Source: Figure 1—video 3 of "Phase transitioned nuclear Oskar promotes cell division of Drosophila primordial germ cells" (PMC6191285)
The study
The authors examine the physical properties of germ granules, membraneless RNA-protein bodies in the germ plasm at the posterior pole of the Drosophila embryo. They use live imaging and photobleaching to ask how granule proteins such as Oskar and Vasa exchange with their surroundings.

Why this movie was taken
It is the control for a fluorescence loss in photobleaching (FLIP) experiment, in which a small square of germ plasm is bleached continuously. Here the 488 nm laser repeatedly hits a 3 µm square outside the embryo instead. The embryo is live, at nuclear cycles 1–5, and imaged at room temperature by laser scanning confocal microscopy. The caption does not name the protein; the text and file order indicate GFP-tagged Oskar (Osk:GFP), which marks germ granules. Single panel. Colours show fluorescence intensity, not different markers: black/blue is low, through green and yellow to red and white, high (bar 0–65535). One image per second for about 4 min; clock in seconds. No scale bar is visible.

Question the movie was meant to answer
Does germ plasm fluorescence change over four minutes of imaging when the bleached spot lies outside the embryo, and if so how much and where?

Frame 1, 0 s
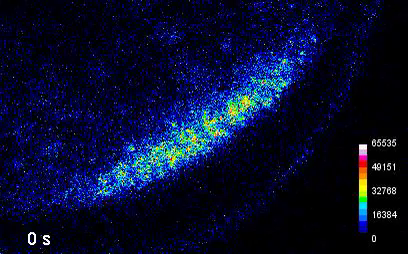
The embryo holds its germ plasm as a crescent of cytoplasm against the posterior cortex, where Oskar, Vasa, other proteins and maternal mRNAs such as *nanos* are concentrated in germ granules. From other work, Oskar organizes these assemblies during oogenesis and recruits Vasa and the RNAs (PMC9812407, PMC5458760). At cycles 1–5 the nuclei are still dividing deep in a shared cytoplasm; only several cycles later do some reach the pole and bud off as pole cells, which inherit the granules and become the germline.

Osk:GFP is the likely label, but the same recording is also filed under a Vasa:GFP caption, so Vasa is not excluded; either would mark germ granules. The marker is strongly enriched in this cortical band. Brighter clusters sit within a dimmer haze, probably groups of granules among unresolved small granules and soluble protein; single-pixel speckle is detector noise. The signal fades toward the crescent's flanks and is low in the interior, where faint patches could be yolk autofluorescence or stray granules. A dark gap, probably perivitelline space, separates the band from a faint outer line, likely the vitelline membrane.

In FLIP, bleaching one spot drains distant fluorescence only if the protein leaves granules and moves through the bleached spot. Here the laser hits outside the embryo, so exchange should remove nothing; any loss would have to come from imaging, scattered light, or germ plasm drifting or leaving focus. This frame sets the baseline: a continuous, polarized crescent with no bleached gap.

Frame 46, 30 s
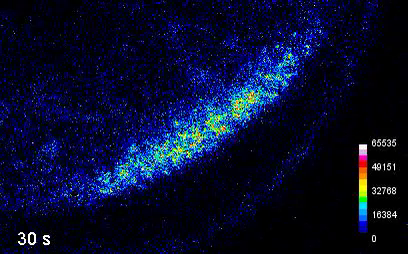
The germ plasm keeps its crescent shape over these 30 s, but its fluorescence has already begun to slip: averaged over the band and over several seconds, it is about 4% lower than at the start. Flicker hides so small a change in any single frame. With no bleached spot in the germ plasm, granule exchange cannot explain it; bleaching by the routine scanning, or granules leaving the focal plane, probably can.

The brighter clusters keep their order: the strongest pair, partway toward one flank, and its dimmer neighbours can be followed throughout. This persistence supports the earlier reading that they are real groups of granules, and suggests that the germ plasm is not mixing freely at this scale, probably because granules are held near the cortex. It does not show that the tagged molecules stay put: granules could exchange protein at steady state and look unchanged.

The clusters creep along the crescent toward that brighter flank, and not all equally. Those near the brighter flank travel several times farther than those at the fainter flank, so the visible band lengthens by about 2%. Cytoplasmic flow or rotation of the embryo would stretch it this way; simple drift of the whole embryo would not. Either could also bring different granules into focus, so small local brightness changes need not mean gain or loss of protein.

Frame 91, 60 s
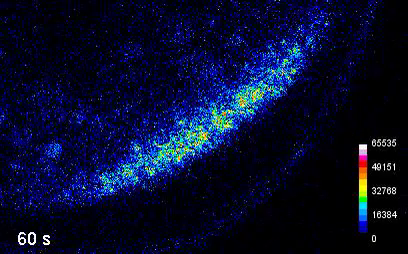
The germ plasm is still a continuous crescent after a minute, with no local gap, while its fluorescence continues to fall slowly: summed over the band it is now about 6% below the start. The strongest granule groups change less than those toward the fainter flank, which are down by about a tenth, so the loss is not quite uniform. Mild bleaching by the scan fits the steadiness; granules moving out of focus would fit the unevenness.

The granule clusters keep their order while moving further toward the brighter flank, a little faster than before. Groups near that flank again move two to three times as far as those at the fainter flank, so the band is now nearly 5% longer between the same groups. A faint interior patch beneath the brighter flank moves with the clusters next to it, whereas the round patch beneath the fainter flank moves only slightly, toward the cortex. Cortex and nearby deeper cytoplasm therefore seem to travel together within each region, in a pattern that favours flow or rotation over uniform drift. The outer envelope line edges slightly inward instead; its smoothness hides any movement along it.

The round patch beneath the fainter flank becomes rounder and clearer, brightening by about a quarter since 30 s. It is probably a yolk body or granule cluster drifting into focus; nothing shows Oskar accumulating there.

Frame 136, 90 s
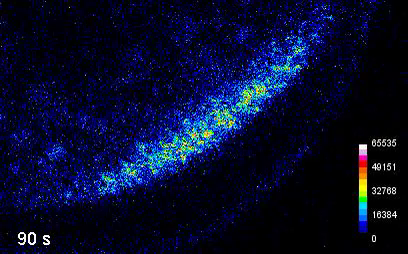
The germ plasm has lost about a tenth of its starting fluorescence by 90 s, although the crescent is continuous and has no local gap. The decline is spread along most of the band and is again largest toward the fainter flank. A bleached spot that drained the germ plasm would leave its deepest loss beside the spot; there is none here, so slow imaging bleaching with some change of focus remains the likely reading.

The granule clusters keep their order and continue along the cortex toward the brighter flank at nearly the pace of the previous interval, still with the largest movement near that flank. Near the middle of the band, one cluster now looks like two close foci and stays that way from about 75 s. Probably neighbouring granule groups are shifting slightly or entering focus; granule division is not resolved here.

The deeper cytoplasm keeps step with the germ plasm above it. The faint patch beneath the brighter flank moves as far as the clusters beside it, and the round patch beneath the fainter flank moves little, like the cortex there. The round patch is now about half as bright again as at the start, more than in the last interval, as if its centre is still coming into focus. Its brightening while the germ plasm dims shows that the optical section is changing, so imaging bleaching cannot be the whole story.

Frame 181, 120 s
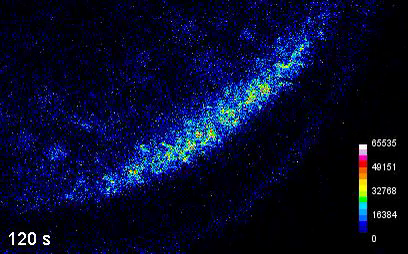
The germ plasm reaches two minutes as a continuous crescent with no local gap, but with roughly 15% less fluorescence than at the start. Loss now differs clearly along the band: the strongest pair and its mid-band neighbours are down by 10–15%, while granule groups toward the fainter flank are down by a quarter or more. Uniform bleaching would dim all of them by the same fraction, so granules near the fainter flank are probably also leaving the focal plane.

Granule clusters keep their order, and the two close foci near the middle remain distinguishable as the band moves further along the cortex. Their survival makes a lasting arrangement of granule groups more likely than chance noise, but says nothing about how fast protein molecules exchange within them.

The movement toward the brighter flank is slowing, and the same granule groups now lie about 8% farther apart along the band than at the start. The interior patch beneath the brighter flank does not slow with them: it travels about half as far again as the clusters beside it, so deeper cytoplasm may be sliding a little past the germ plasm. The round patch shifts slightly toward the cortex and is only a little dimmer than at 90 s. Cytoplasmic flow or slight rotation could each give this pattern.

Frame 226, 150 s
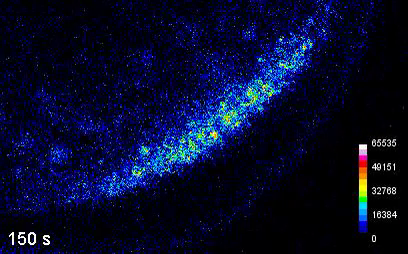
The germ plasm keeps its crescent through 150 s, still with no local gap, while its fluorescence falls by a further few percent to about 20% below the start. The strongest pair toward the brighter flank loses about a tenth in this interval, but the neighbouring mid-band cluster and the two close foci lose much less. Single clusters also dim and recover within seconds, so the trend is secure only when averaged over time.

A small granule group at the inner edge of the band keeps its place beside the main crescent throughout, neither merging with it nor dispersing. This suggests that local granule arrangement persists even at the cytoplasmic face of the germ plasm, though molecular exchange remains invisible here.

The movement along the cortex has slowed again, and it is now nearly even: cortical clusters and the round interior patch shift by a similarly tiny amount in roughly the same direction. The stretching of the band has therefore almost stopped. Flow or rotation coming to rest would fit, with no sign of granules streaming past one another.

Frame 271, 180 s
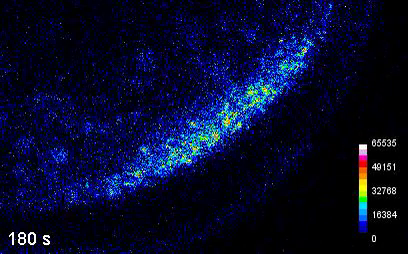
The germ plasm passes three minutes as an unbroken crescent holding a little over three quarters of its starting fluorescence. The fall in this interval is small, about 3% of the starting signal, and uneven: the strongest pair holds steady and a mid-band cluster dips, while granule groups at the fainter flank have now lost about 40% since the start. That part of the crescent is visibly sparser. Its position at one end argues against even bleaching as the only cause; the focal plane is probably passing out of the granule layer there.

The earlier creep has almost stopped: cortical clusters, the small group at the inner edge and the round interior patch all stay nearly in place. Slow settling of the embryo or brief cytoplasmic movement would fit better than continuous flow. The inner-edge group still neither joins the main band nor disperses, probably because the surrounding cytoplasm is quiet or its granules are tethered; this movie cannot separate the two.

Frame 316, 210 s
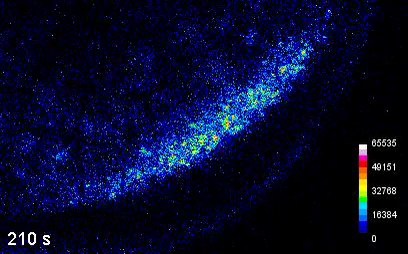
The germ plasm at 210 s is still a continuous cortical crescent with no bleached gap, at roughly three quarters of its starting fluorescence. The broad granule group between mid-band and the brighter flank, formerly the strongest pair, loses some of its bright peaks, mostly in the second half of the interval, and drops by several percent. Its nearest neighbours on both sides hold steady, so a uniform loss by bleaching is a poor explanation for this group; granules shifting slightly in depth would fit better. The fainter flank goes on dimming.

The germ plasm now moves back. Granule groups near the brighter flank retreat toward the interior and lose part of the distance they gained, while those at the fainter flank barely move, so the band shortens slightly. The interior patch beneath the brighter flank retreats with the clusters beside it. A reversal that again involves cortex and deeper cytoplasm together is easier to explain by oscillating cytoplasmic flow or rocking of the embryo than by steady drift. Granule groups still keep their neighbours and show no streaming or mixing at this scale, though tethering itself is not tested.

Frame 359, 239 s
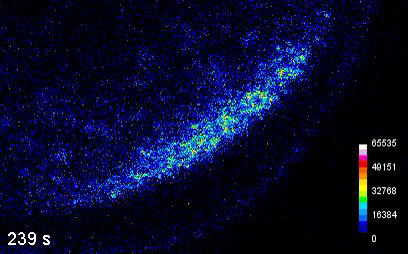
The germ plasm ends the four minutes as a continuous cortical crescent without a local gap, but with about a quarter of its fluorescence gone: 23% for the embryo's whole visible signal and about 30% for granule groups followed as they move. The broad group toward the brighter flank flickers, with brighter peaks in some frames, yet its average does not return to its 180 s level. Its peaks surround a dimmer centre, probably several neighbouring granules, since nothing here resolves a hollow granule.

The groups near the brighter flank continue their slow retreat, and the band is now only about 5% longer than at the start. The inner-edge group stays beside the crescent, and the round interior patch persists but has faded back to about its starting brightness.

The control therefore shows no bleached gap and no draining from one point, but it does not show stable fluorescence. Groups at the fainter flank have lost about half their signal and those near the brighter flank 10–25%, so scanning and change of focus probably both contribute. A distant loss seen when germ plasm itself is bleached would point to mobile granule protein only to the extent that it exceeds this background, and provided that light scattered from a spot inside the embryo, which this control may underestimate, is minor.

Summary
Germ plasm is a polarized store of granules at the posterior cortex; in other work, Oskar organizes it and recruits Vasa (PMC9812407, PMC5458760), and later pole cells inherit it. The label is probably Osk:GFP, although the same recording is also filed under Vasa:GFP. It remains a continuous crescent from 0 to 239 s, with brighter granule groups in a dimmer haze. Beneath second-to-second flicker its fluorescence falls steadily, by about 4% at 30 s, 10% at 90 s, 15% at 120 s and 25–30% by the end.

Granule groups keep their order but move. Until about 120 s they shift toward the brighter flank, farthest near that flank, so the band stretches by about 8%. Movement is nearly still between 150 and 180 s, then groups near the brighter flank move partly back, leaving the band about 5% longer. Nearby interior patches mostly follow similar paths, so cortex and deeper cytoplasm shift together for most of the movie.

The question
Yes, germ plasm fluorescence changes. With the laser outside the embryo it loses about a quarter in four minutes: 23% summed over the visible embryo and about 30% for granule groups followed as they move. These values are read back from the display scale and are approximate. There is no local gap. The loss is graded along the band: about half at the fainter flank, 17–25% at mid-band and the strongest pair, and 10–25% toward the brighter flank. Diffuse interior signal and the envelope line also fade by about a fifth, mostly in the first half, which suggests bleaching by routine scanning. The gradient, and the round interior patch that brightens by half and then fades, show that the optical section also changes. The movie cannot apportion the two.

In the companion movie, where Osk:GFP germ plasm is bleached continuously, the nearest regions lose about half or more, while the farthest lose only about 20–40%. Loss beside the bleached square exceeds this control; loss at the far flanks does not clearly do so. This movie cannot measure Oskar exchange by itself.

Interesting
1. The germ plasm stretches, pauses and partly returns within four minutes. This could be pulsed cytoplasmic flow, known in early embryos and strongest at cycles 4–6 (PMC10645513), or embryo rotation through the focal plane. Confidence is high for the movement, low for its cause. Test by imaging volumes with nuclear and cortical markers, and by blocking actomyosin.

2. Granule groups, including one at the inner edge, keep their neighbours for four minutes while the band moves. Tethering or quiet cytoplasm could explain this. Confidence is high for persistence, low for tethering. Test by tracking single granules after disrupting actin or microtubules.

3. The round interior patch persists throughout and is brightest around 90 s. It may be autofluorescent yolk or granule protein outside the main germ plasm. Confidence in either identity is low. Test with unlabelled embryos, spectral imaging and a Vasa marker.

